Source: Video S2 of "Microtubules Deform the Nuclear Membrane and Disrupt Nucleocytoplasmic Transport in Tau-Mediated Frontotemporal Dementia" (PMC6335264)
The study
The authors grow excitatory cortical neurons from human induced pluripotent stem cells (iPSCs) carrying mutations in MAPT, the gene for the microtubule-associated protein tau, that cause inherited frontotemporal dementia. They compare them with control neurons and examine tau, microtubules and the nucleus.

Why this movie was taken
It is a drug test accompanying the live imaging of microtubule dynamics. Neurons of the patient-derived line MAPT IVS10+16-A, about 100 days in culture, express GFP-EB3 (green), which binds the plus ends of growing microtubules. No separate marker labels the nucleus. Left panel: labelled Vehicle (DMSO is the vehicle in the methods). Right panel: labelled + Nocodazole, a microtubule-depolymerising drug (33 µM for 2 h before imaging). The caption says before and after treatment, but the panels show different fields of cells. Confocal imaging at 1 frame per second; the printed clock runs from 00:00 to 04:09, read as min:s. Scale bars 10 µm.

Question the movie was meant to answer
How does the GFP-EB3 signal behave over time in the cell bodies of these neurons, with and without nocodazole?

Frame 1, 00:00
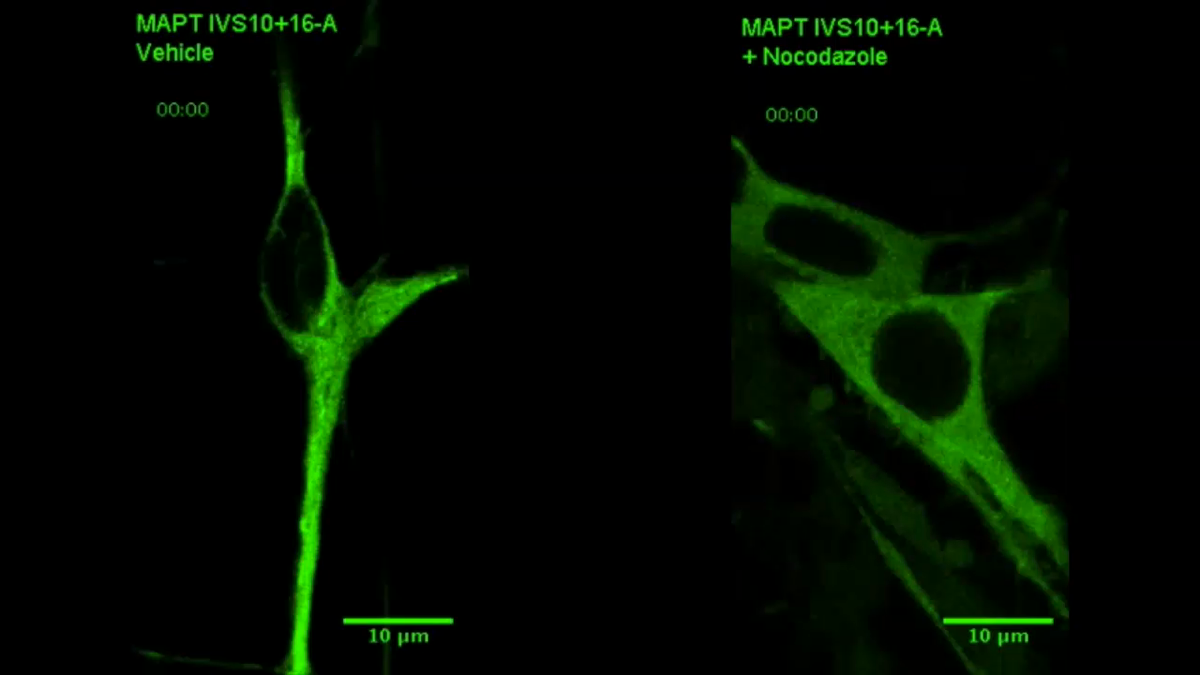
The patient neurons are carrying GFP-EB3, which normally binds the growing plus ends of microtubules and lets go as the lattice behind them matures, so each growing end should travel as a short comet over a haze of unbound protein. In a neuron, these microtubules fill the neurites and run around the nucleus, where they serve as tracks and can also push or pull on the nuclear envelope. The IVS10+16 mutation is known to favour exon 10 inclusion and so 4R tau, which binds microtubules more strongly. The test is whether any unusual microtubule behaviour in the cell body depends on polymer, which nocodazole should remove by blocking tubulin assembly.

In the vehicle neuron, GFP-EB3 is dense and streaky in the processes and thins to a narrow rim around a large dark space, presumably the nucleus, since it excludes the reporter. A faint lengthwise line divides that space into a darker and a hazier part, and a short spur enters from its edge. These could be microtubules in folds of the envelope, or lying just above or below the nucleus in the optical section. In the nocodazole-treated cells, GFP-EB3 is spread evenly through the cytoplasm, as expected without growing ends, and the presumed nuclei are unfolded, although the larger one comes to a blunt corner at its lower end. One still cannot show growth, and these are different cells.

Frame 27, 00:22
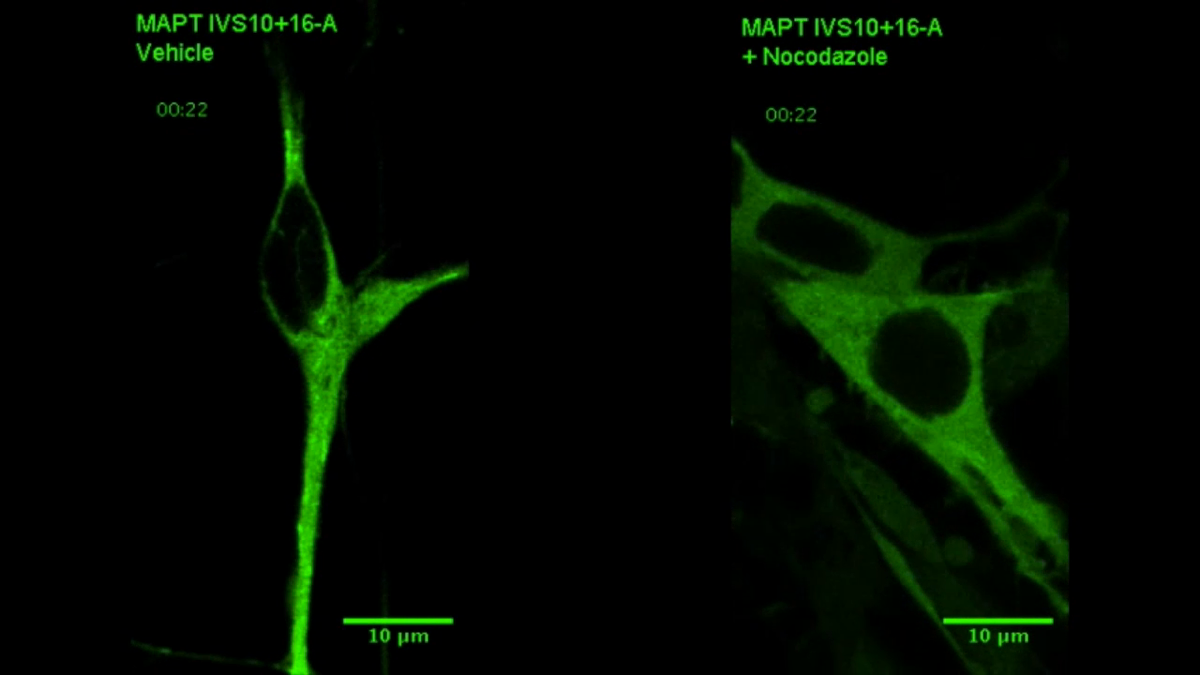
The vehicle neuron is extending microtubules along its processes and beside its nucleus, while its overall shape holds. Second by second, single comets can be followed where crowding is low. One runs about 1.4 µm up the thin cytoplasm beside the nucleus, toward the upper neck, between 00:03 and 00:18 at nearly 0.1 µm/s. Another moves outward in the side branch at a similar speed, and others leave the cell body along the thick process and the neck. This is slower than the 0.2 µm/s average reported for other iPSC-derived neurons, but close to mouse cortical neurons (PMC11699562). In the crowded base of the cell body, comets still overlap too much to separate.

The faint line running lengthwise through the presumed nucleus is still there after 22 s, as is the short spur at its edge. Passing comets would have moved on, so the line probably marks a lasting feature, such as a cytoplasm-filled fold or a bundle. The nucleus stays hazier on one side of it, which fits the border of a fold or lobe better than a lone bundle, although glow from the nearby cell body could add to the haze.

In the nocodazole-treated cells, GFP-EB3 stays diffuse. The nuclei shift slightly and the fringed margins still change, so these cells remain motile, probably through actin.

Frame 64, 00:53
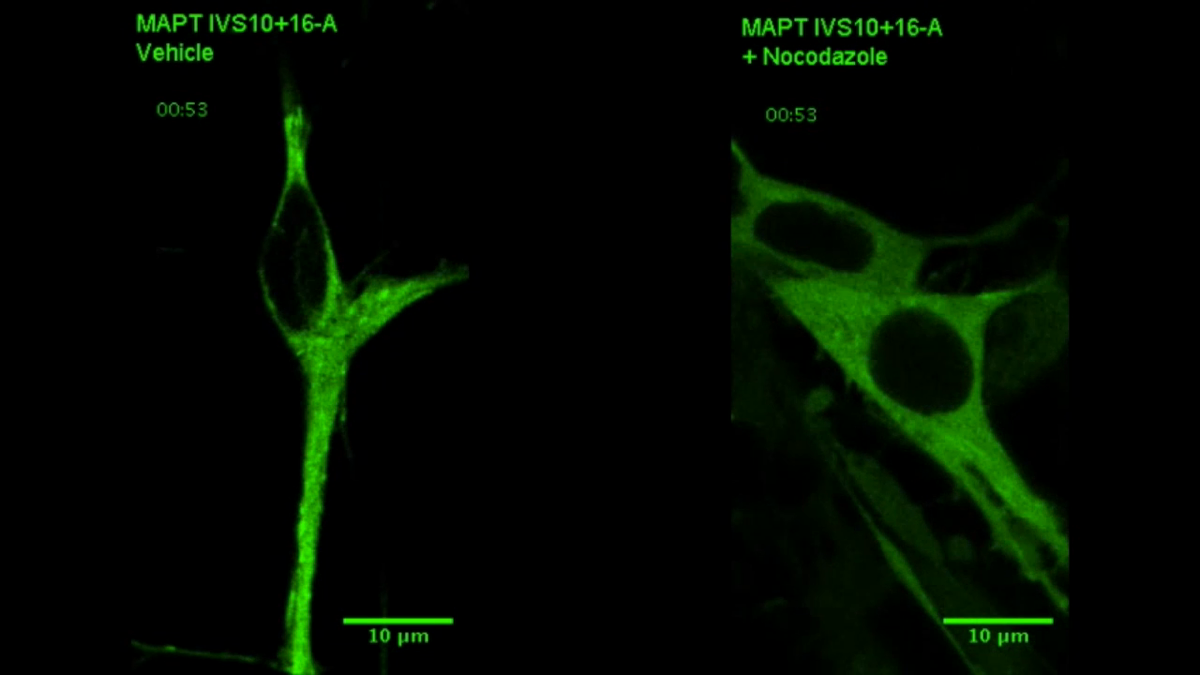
The vehicle neuron is growing microtubules along its nuclear rim and out into its processes, while its cell body holds its form. On the rim, a bright dash appears near 00:40 and slides toward the base of the cell body at about 0.08 µm/s, opposite to the earlier rim comet, so microtubules of both polarities run in the narrow cytoplasm pressed against the envelope. A bead on the fine side process travels away from the cell body from about 00:35, as expected for a single plus end. Most dashes in the thick process and the neck also move outward, whereas one near the root of the side branch heads toward the cell body. Opposed growth of this kind is usual in dendrites, but these processes are not identified.

The lengthwise line within the nuclear space is fainter but still in place after 53 s, which again favours a lasting fold or bundle over one passing comet.

The nocodazole-treated cells show no comparable dashes: GFP-EB3 remains diffuse, consistent with blocked assembly, and their nuclei stay unfolded despite slight changes in outline.

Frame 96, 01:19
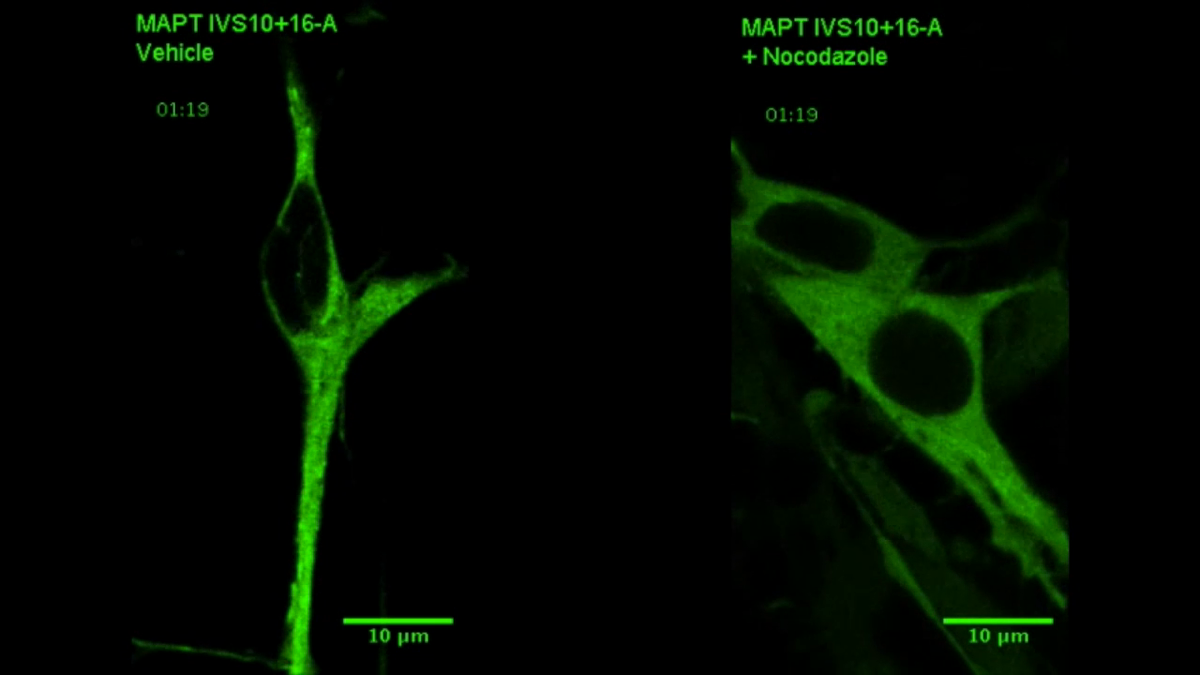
The vehicle neuron sends a burst of plus ends up its neck, away from the nucleus: several dashes climb side by side at about 0.1 µm/s, so the bundle there is growing mostly outward. On the rim, a fainter dash has been creeping from mid-nucleus toward the notch since about 00:50, at roughly 0.07 µm/s.

Inside the presumed nucleus, GFP-EB3 concentrates at one point on the lengthwise line. The spot appears by 01:14 and has moved less than 0.2 µm along the line, toward the neck, by 01:19. Comets elsewhere in this neuron would have covered about twice that, so this end may be growing slowly against an obstacle or partly along the optical axis. Its position on the lasting line fits a microtubule end reaching into a fold, though a bundle just over or under the nucleus could look the same.

The short spur has sharpened and meets the rim at a notch in the nuclear outline, which favours an indented envelope there. The upper neck leans sideways by about 0.6 µm, carrying the nuclear tip with it.

The nocodazole-treated cells keep diffuse GFP-EB3 and unfolded nuclei, while their margins still remodel.

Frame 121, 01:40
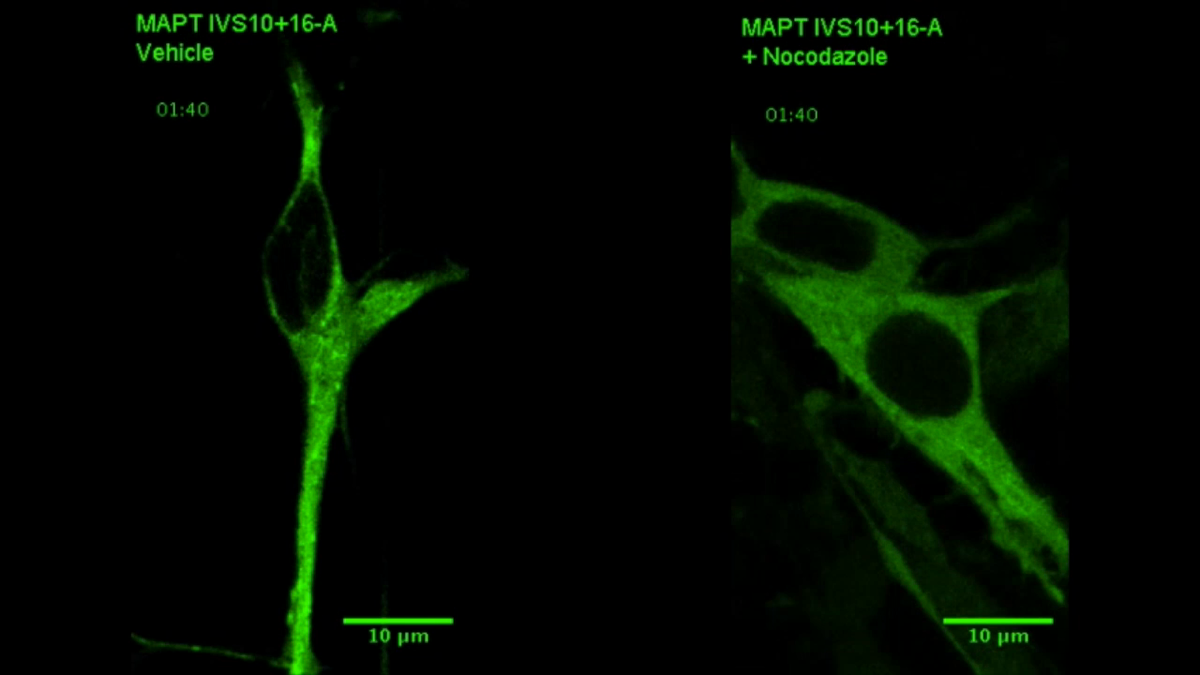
The vehicle neuron's end on the nuclear line slows, stalls and then loses its GFP-EB3. The spot dims around 01:24 without disappearing, brightens again by 01:30 and vanishes between 01:32 and 01:34. Since it appeared it has crept about 0.5 µm along the line toward the neck, at roughly 0.03 µm/s, and then stopped for its last few seconds. One continuous slow spot fits a plus end meeting resistance, perhaps in a narrow fold, and then pausing or shrinking; growth along the optical axis or a focus change could look similar. The faint line outlasts it, so the structure does not depend on that end.

Around the nucleus growth continues at ordinary speed. A bright grain forms on the lower rim by about 01:35 and begins sliding toward the base of the cell body, the fainter rim dash keeps nearing the notch, and one comet advances down the thick process at about 0.12 µm/s. The spur weakens, but the notch stays. The nuclear tip has shifted about another 0.6 µm sideways, while the lower nucleus barely moves, so the nucleus is bending slightly with its neck.

The nocodazole-treated cells still show diffuse GFP-EB3, no comparable spots and unfolded nuclei.

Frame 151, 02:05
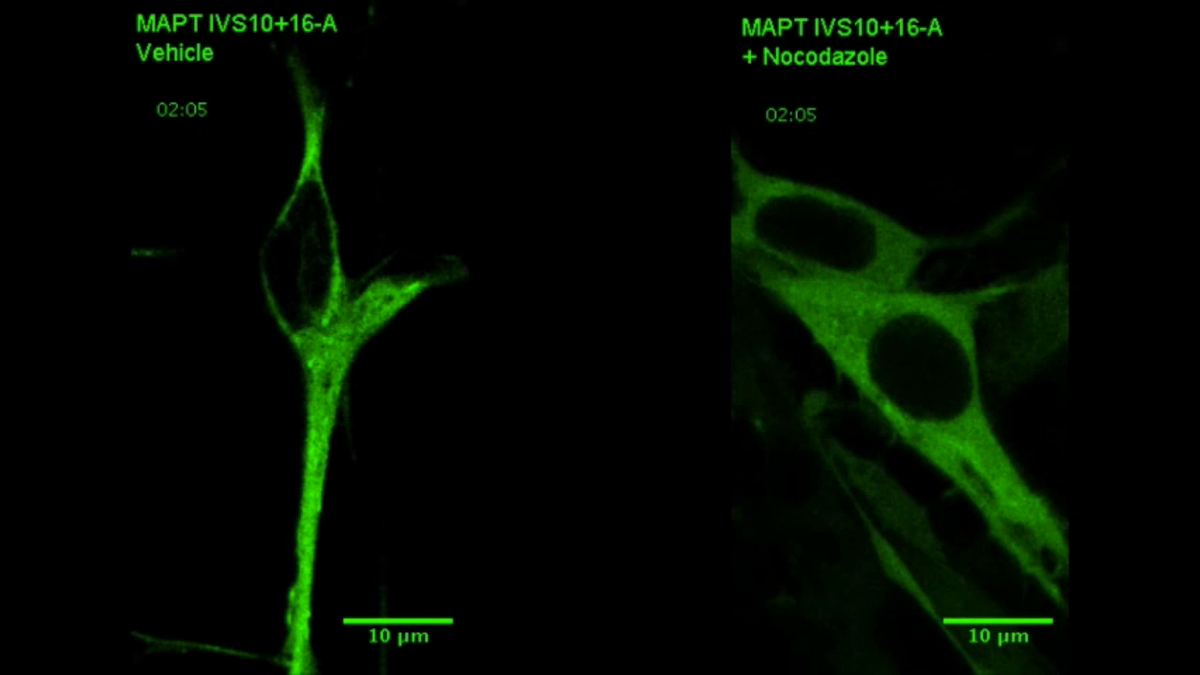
The vehicle neuron keeps extending microtubules around dark organelle-sized gaps in its cytoplasm. One comet covers nearly 5 µm of the thick process between 01:28 and 02:07. One gap at the base of that process stays nearly in place from 01:53 to 02:05, and others open in the side branch; they are probably vesicles or mitochondria that exclude the reporter. The streaks that gather along the branch's edge by 02:01 are moving outward toward its tip, so plus ends are growing into it.

At the nucleus, the grain on the lower rim slides more than 1 µm toward the base of the cell body before fading near 01:58. The faint dash climbing the other way reaches the notch at about 01:50. The envelope is therefore lined by microtubules growing in both directions, and at least one grows up to the indentation. The lengthwise line and the notch persist, but no bright spot returns to the line.

The upper neck narrows and dims toward its far end, through thinning or a shift out of focus. A thin neighbouring process lights up briefly.

The nocodazole-treated cells still lack streaks, though the larger cell's fringed end reshapes its gaps. Such edge motility evidently does not need EB3-decorated growth.

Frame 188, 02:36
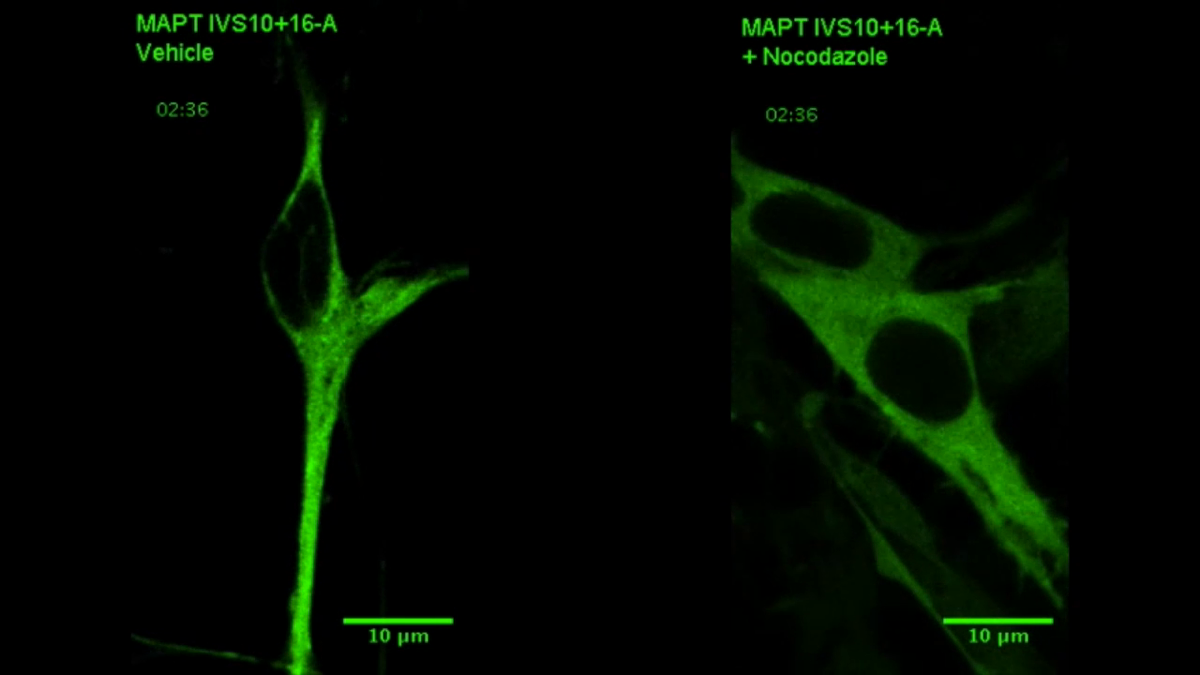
The vehicle neuron is growing microtubules into its side branch as the branch remodels. Dashes in the branch move outward at about 0.1 µm/s, and by 02:36 the faint, broad end seen at 02:05 has given way to a narrow, brighter tip, while fine filaments stand out alongside. Plus ends are probably filling a tip reshaped by actin. In the thick process, comets continue away from the cell body, one covering about 2.3 µm from 02:15. Its low side bulge has shrunk, but the shaft keeps its width. A neighbouring process also fades from about 02:25, so a small focus shift could contribute.

Next to the nucleus, a dash moves from the neck onto the nuclear tip until about 02:25, against the usual outward direction there, while a strip beside the lower nucleus advances toward the neck. Both polarities again share the perinuclear cytoplasm. The lengthwise line and the notch with its spur persist past two and a half minutes.

The nocodazole-treated cells still show diffuse GFP-EB3 and unfolded nuclei. From about 02:20 a small bright spot is present in the thin cytoplasm between the larger nucleus and the cell edge. The larger cell's thin side extension ends shorter and blunter, either retracting or leaving focus.

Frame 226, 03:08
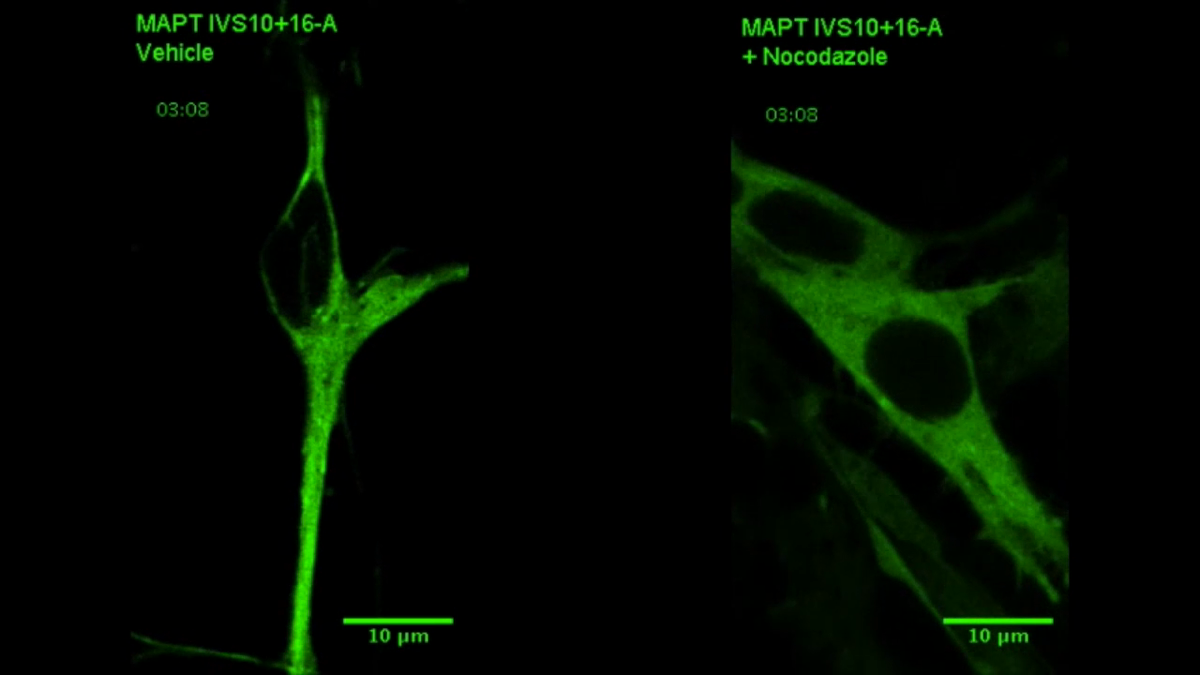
The vehicle neuron grows a prominent dash along its nuclear rim and into the neck. It brightens on the side of the rim above the notch, climbs to the nuclear tip between about 02:51 and 03:08 at roughly 0.08 µm/s, and is entering the base of the neck as the interval ends. Another comet ascends the opposite rim by about 1.5 µm between 02:33 and 02:53. The tip is thus where ends growing past the nucleus converge into the neck, which resolves into parallel streaks, probably bundled microtubules.

Several bright grains sit by 03:08 where the lengthwise line meets the cytoplasm at the base of the cell body, and the line looks almost like a narrow loop open toward that base. This fits a cytoplasm-filled fold entered from below, although no comet can be followed into it and a bundle over or under the nucleus could look similar.

Comets continue down the thick process, whose low bulge flattens after about 02:52.

The nocodazole-treated cells keep diffuse GFP-EB3 and unfolded nuclei. The small spot beside the larger nucleus persists and creeps at about 0.02 µm/s, far slower than a vehicle comet. The blunt side extension is tapered again, so its earlier shortening was not lasting.

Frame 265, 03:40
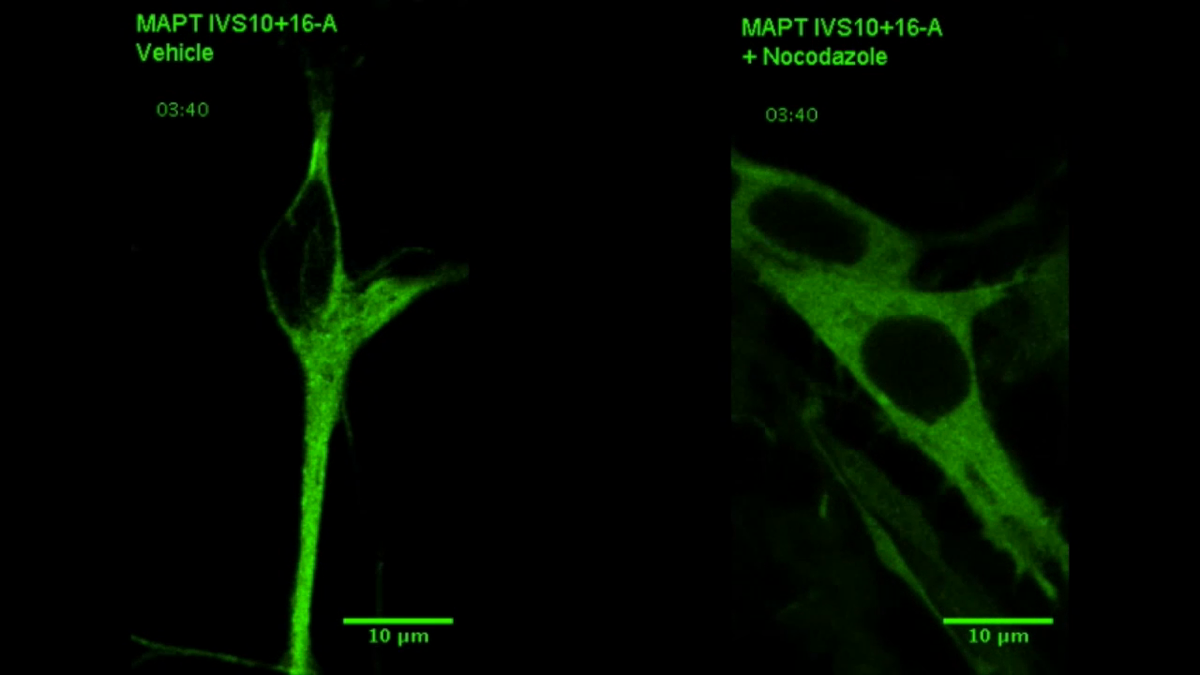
The vehicle neuron drives the rim dash into its neck, where it becomes the strongest GFP-EB3 signal. Between 03:24 and 03:40 the front of the streak advances about 1.6 µm, at the 0.1 µm/s of ordinary comets, while its lower end nearly stays in place, leaving it close to 3 µm long. A growing front with a lasting tail probably means that several ends follow one another through the narrow base of the neck in one bundle. Beyond it the neck dims and blurs, so a change in tilt or focus could contribute.

The grains at the lower end of the nucleus are gone by 03:14. On the nearby shoulder of the cell body, bright dashes slide down the edge of the thick process from about 03:16 to 03:30, so here too the signal travels outward. The looped line and notch outlast these events, again suggesting stable folds. The fine filament beside the side branch extends and arches as the branch tip fades.

The nocodazole-treated cells keep diffuse GFP-EB3. Their nuclei remain unfolded, although the larger one again becomes slightly angular at its lower end, as at the start, so small shape changes do not require visible EB3 comets.

